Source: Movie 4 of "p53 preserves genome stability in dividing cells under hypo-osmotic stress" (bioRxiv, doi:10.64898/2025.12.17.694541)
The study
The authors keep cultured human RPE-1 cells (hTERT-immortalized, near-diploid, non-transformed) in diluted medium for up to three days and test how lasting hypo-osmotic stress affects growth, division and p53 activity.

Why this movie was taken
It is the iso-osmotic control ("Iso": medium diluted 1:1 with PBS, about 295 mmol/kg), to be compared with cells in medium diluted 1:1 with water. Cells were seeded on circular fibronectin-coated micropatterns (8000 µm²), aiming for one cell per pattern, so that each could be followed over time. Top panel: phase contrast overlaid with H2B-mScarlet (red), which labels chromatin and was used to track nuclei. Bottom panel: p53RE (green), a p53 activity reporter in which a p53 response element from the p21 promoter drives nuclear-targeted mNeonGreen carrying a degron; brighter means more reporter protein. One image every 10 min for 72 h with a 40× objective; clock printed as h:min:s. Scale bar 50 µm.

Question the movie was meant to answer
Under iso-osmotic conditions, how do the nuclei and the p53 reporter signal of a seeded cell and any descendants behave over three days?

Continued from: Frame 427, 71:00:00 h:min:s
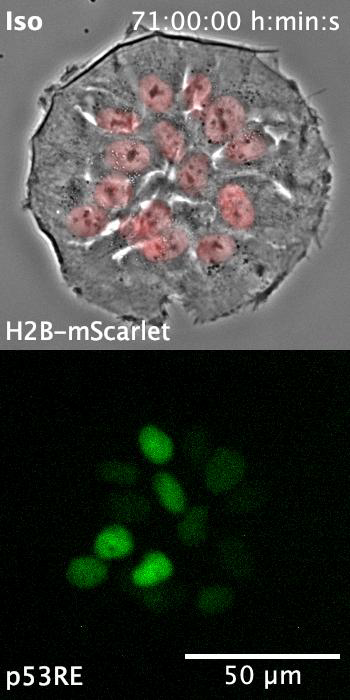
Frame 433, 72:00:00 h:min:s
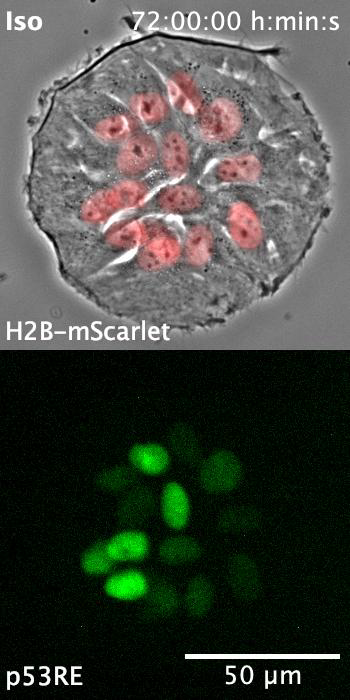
The three-day run ends with every visible cell in interphase and p53 output still split between siblings. The narrow nucleus that began dim has brightened further and, free of overlap, already matched the mean of the three persistently bright ones by 71:50. This makes newly rising p53 output more likely still. The extra gain of nearly all nuclei in the last frame is shared by H2B-mScarlet and the empty field, so it is an imaging change. The fading sister stays at about 70% of the bright ones, even while pressed against a bright neighbour.

Fourteen nuclei are distinct, with the fifteenth probably hidden in a bright overlap. The undivided candidate keeps nucleoli and faint p53RE at least 26 h after its last division, so its pause still lacks an obvious p53 cause. The high-reporter cells are only 12–13 h past mitosis, too early to call arrested.

Locally, cells slide past one another along thickened contact ridges, and the rim notch closes as lamellae re-cover fibronectin. Under iso-osmotic conditions, then, one founder passed through nearly four rounds of division, with p53 output appearing late and in only some descendants.

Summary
RPE-1 cells grip fibronectin through integrins, migrate within the island, round up to divide, then respread. MDM2 normally keeps p53 scarce. When p53 is active it drives p21, and the p53RE reporter reads that output. One founder divided at 12:50. Its descendants divided again at 27:50 and 29:30, and a third time at 43:40–45:50. Seven of eight divided a fourth time between 58:40 and 61:50, giving fifteen cells. Cycles lasted roughly 13–18 h. p53RE stayed low in all cells to about 50 h. A later shared brightening largely followed H2B-mScarlet and the empty field, so it says little about p53. By 55:40 p53RE was strong in two of eight cells. Both still divided: p53RE dispersed at envelope breakdown and was reimported into four daughters by about 60 h. By 72 h three of these stayed bright and one had faded to about 70% of their level, while a formerly dim nucleus rose from about 68 h to match them. Between divisions the cells migrated together, sometimes rotating, and filled the island as an almost continuous sheet.

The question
The movie answers this clearly for one lineage and only partly in general. Under iso-osmotic conditions the cells keep proliferating: one nucleus at 0 h, six at 45 h, and fifteen by 61:50, all but one probably countable at 72 h. p53RE is barely detectable at 0 and 45 h, then becomes strong in a minority, as 60:30, 62:40 and 72:00 show. Higher p53 output therefore arises late and unevenly without osmotic stress, and did not block the fourth division. Field-wide brightness steps, notably at 59:50, 64:20 and 72:00, change all nuclei together, so only differences between siblings are safe to read as p53. The movie cannot show whether bright cells later arrest, because it ends 12–13 h after their mitoses. It contains no hypo-osmotic cells and only one founder, so typical behaviour and the comparison need replicates.

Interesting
First, both high-p53RE cells completed mitosis. p53 output may have risen after their commitment to divide, or p21 may have stayed below an arresting level. The divisions are clear; the cause is a guess. In other RPE-1 cultures, natural S-phase damage raises p21 in the mother's G2, and daughters inherit it [PMC5364389]. A CDK2 activity sensor with tagged p21, plus 53BP1 imaging for replication damage, followed for another day, would test both this and daughter fate.

Second, the four bright daughters diverged: three kept p53RE for about 12 h and one faded, while a dim relative brightened. This suggests that p53 output is reset in individual cells. I am fairly sure, since comparing siblings in the same frame removes field-wide changes, though nuclear thickness still affects brightness. Measuring reporter half-life in cycloheximide and confocal signal per nuclear volume, with an MDM2 inhibitor as a positive control, would help.

Third, one cell remained undivided for at least 26 h with faint p53RE. It may be slow or quiescent without strong p53 output. Its identity through overlaps is fairly, not fully, certain. A PCNA marker and p53 knockout cells would stage it and test p53 dependence.

